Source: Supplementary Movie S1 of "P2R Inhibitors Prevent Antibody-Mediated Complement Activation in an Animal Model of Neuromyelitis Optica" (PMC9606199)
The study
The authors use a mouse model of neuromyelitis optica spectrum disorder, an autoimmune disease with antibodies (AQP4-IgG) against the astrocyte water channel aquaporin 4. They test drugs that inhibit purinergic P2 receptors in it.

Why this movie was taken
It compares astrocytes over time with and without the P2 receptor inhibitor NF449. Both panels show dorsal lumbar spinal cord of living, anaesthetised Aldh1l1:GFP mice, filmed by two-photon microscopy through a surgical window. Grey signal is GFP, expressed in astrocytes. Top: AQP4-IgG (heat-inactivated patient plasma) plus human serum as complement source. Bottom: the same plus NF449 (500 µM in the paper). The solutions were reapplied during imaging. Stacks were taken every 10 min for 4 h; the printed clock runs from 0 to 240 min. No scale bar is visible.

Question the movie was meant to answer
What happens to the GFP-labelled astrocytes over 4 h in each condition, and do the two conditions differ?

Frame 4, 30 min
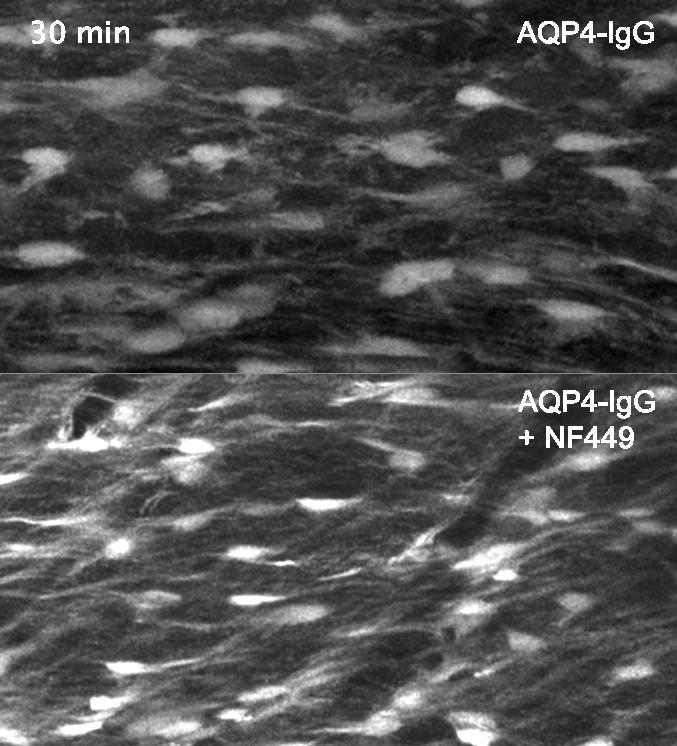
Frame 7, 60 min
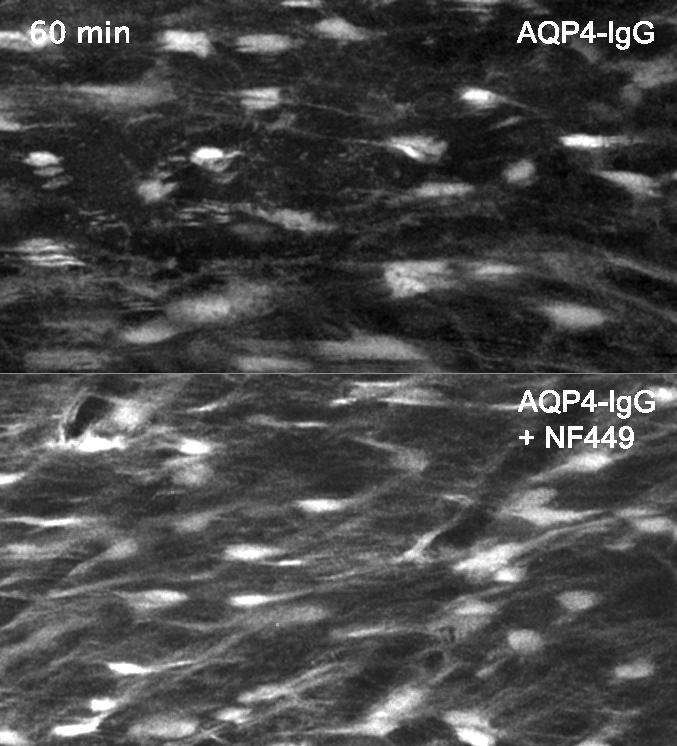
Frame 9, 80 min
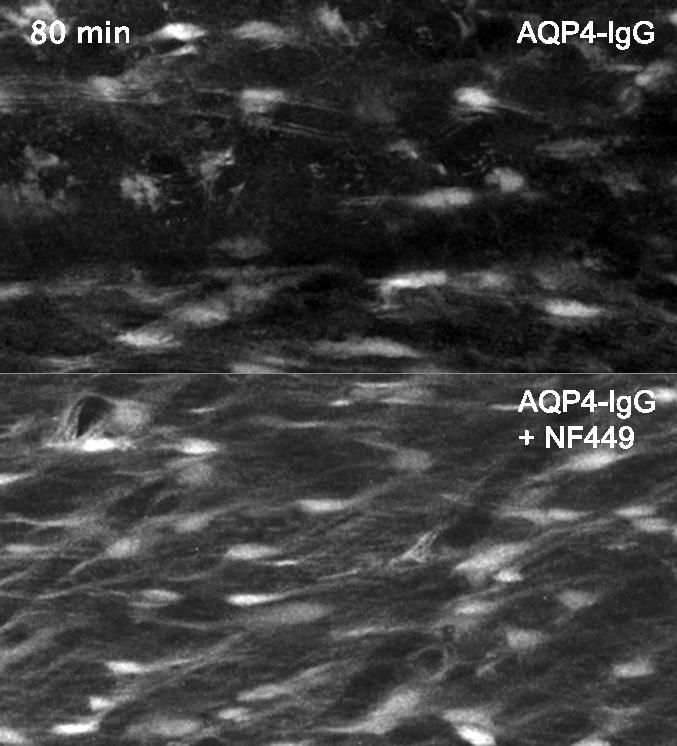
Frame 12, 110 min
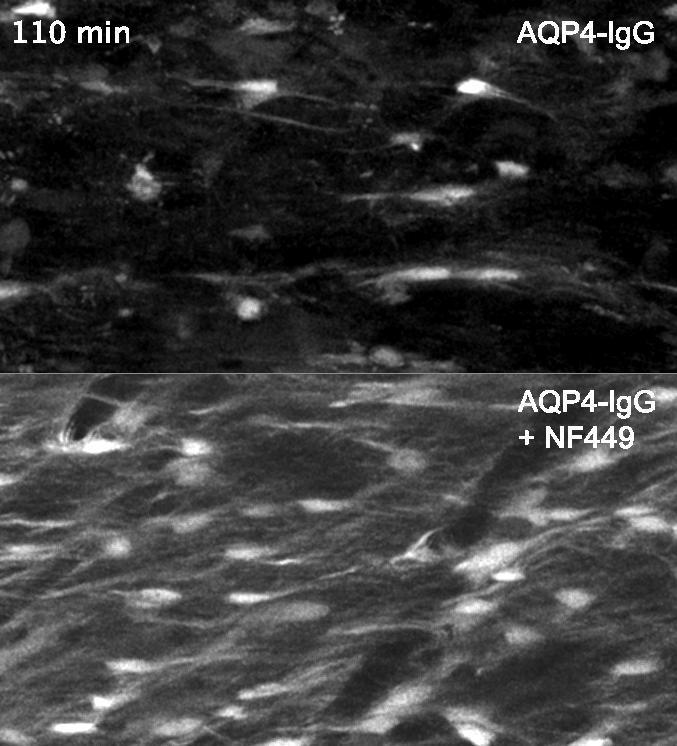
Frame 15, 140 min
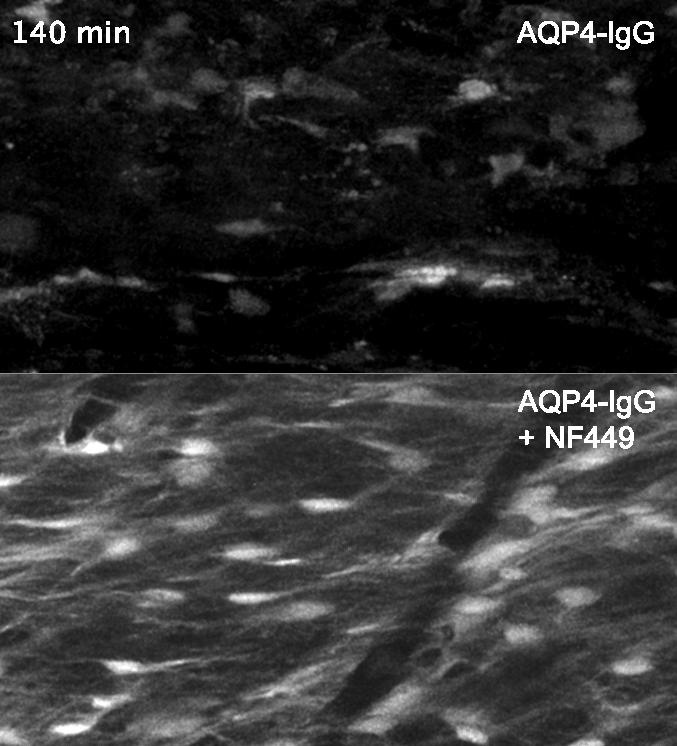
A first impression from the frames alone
A broad, uniform, sharp-edged GFP expanse appears and fades within about 20 min. Seen: at 100 min an even GFP area about ten times a typical soma fills the space where a soma was bright at 90 min, with sharp borders and an enclosed round profile. It is largely gone by 110 min. Freely leaked protein should give a graded halo, not a uniform area with edges. Inference: GFP may be held in massively swollen endfeet, in several cells sharing a boundary, or in a confined perivascular or subpial space, then released or drained. The shape could reveal a compartment that the GFP label does not normally outline.

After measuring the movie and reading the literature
Dying astrocytes smear into smooth patches, then vanish
In one mouse's movie of antibody and complement destroying spinal cord astrocytes, the fluorescent protein twice spread into a smooth patch with little local loss and was mostly gone ten minutes later; the larger patch had one sharp side, but what held it there is untested.

What could not be tested comes first. There is one mouse per panel, one image every 10 min, a 2D view of a stack, and no membrane or extracellular marker. Whether the GFP is inside or outside a cell is therefore inferred.

The patch at 100 min is real. It appears where separate bodies and processes lay ten minutes earlier, covers 10-19 soma outlines, and is the largest flat area in any frame of either panel. Drift and whole-frame brightness do not explain it. The first reader's 'uniform, sharp-edged' is half right: the right and top are sharp, the left is graded.

It is not the only one. A detector for new, transient flat areas picks 2 of 10 hits in the AQP4-IgG panel and 0 of 5 under NF449 (criterion set after seeing the first). The second, at 130 min, is more telling because one cell can be followed: intact at 110 min, lobed at 120, flat at 130, gone at 140. Its edges look softer. In both events the local GFP total hardly changes as the patch forms, then falls to 0.56 and 0.41 of itself in one interval, below every comparison box elsewhere (84 and 164 boxes). The rough conservation is not special, since other boxes behave alike; the sudden loss is.

I read this as swollen, ballooned astrocyte cytoplasm shortly before the GFP escapes (about 60%). GFP already leaked and stopped on one side by a vessel or fibre bundle remains a serious rival (about 28%), favoured by the graded sides.

My first draft argued that the right edge was a lasting wall, because a faint glow appeared on its far side at 120 min. A control scan did not support this. The contrast at 120 min is equalled at 22.6% of random positions (7% in the lower strip), no edge is found there at 90 or 110 min, and a dying cell lies next to the second space and could supply the glow. The reading of bounded spaces filling in turn drops to 10%.

The paper reports survival only. Its Fig. 1B panel labelled 1.5 h looks like the movie's 100 min frame and includes a sliver of the patch, unmarked. Swollen astrocytes, lysis and exudate are known from fixed human lesions, so this is a new live case of a known kind. The authors' earlier papers on the model were not available and may show it. The raw stacks at 90-140 min, with an extracellular dye, would decide between the readings.

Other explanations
(a) Already leaked GFP spreading between cells, stopped on one side by a vessel, septum or fibre bundle: about 28%. For: graded left side, soft second patch, diffuse 110 min remnant, persistent line along the top. Against: sharp right edge; total held until a 10 min frame; the lobed stage before the second patch.
(b) Sheet of swollen endfeet, perivascular or subpial: about 5%. No vessel or pial marker, so untested.
(c) Out-of-plane structure, z-shift or projection: about 6%. For: 2D view, projection method not stated. Against: neighbouring cells hold position, in-plane drift under 1 px; a second event follows one cell through stages. z-shift itself cannot be tested.
(d) Frame or display artefact: about 1%. Against: no whole-frame jump; the duplicated frame is elsewhere.

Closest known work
Nearest opened: PMC3661909 (passages). Human NMO lesions in fixed tissue: complement-coated necrotic astrocytes, GFAP-rich exudate in extracellular space, and, in complement-negative lesions, astrocytes with massively enlarged perinuclear cytoplasm. Same kinds of injury as both main readings; no time sequence.
PMC9606199 (opened): same movie; reports survival only.
PMC6594042 (opened, passages): two-photon eGFP astrocytes; endfeet swell about 67% in area for 2-3 min in spreading depression. Same readout, different cause, smaller, reversible.
PMC6198534 (opened, passages): AQP4-IgG plus complement time-lapse in coculture; permeabilisation, neurite blebs; no such patch in the passages read.
PMC3217904 (opened, passages): protein release through oncotic pores in HeLa cells; general precedent.
Left as new: the live sequence shape loss, flat patch, loss within 10-20 min, n = 2 in one mouse. The authors' earlier papers on this model (refs. 32, 33) did not come up in searches and may already show it.

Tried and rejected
Two compartments sharing a lasting boundary: my draft's main argument, tested with a working control scan (the first returned NaN) and dropped as support. Conservation of GFP as special to the patch: not so, other boxes in the panel change alike; only the later loss is special. Drift, duplicate frames, whole-frame brightness: excluded. Difference detector: fired on gain and focus changes under NF449, replaced. Flat-area hit at frame 16, upper right: already flat in frame 15, not counted as transient. First soma-edge reference misplaced, redone. Enclosed profile as source of the patch: its summed signal does not fall while the patch forms.

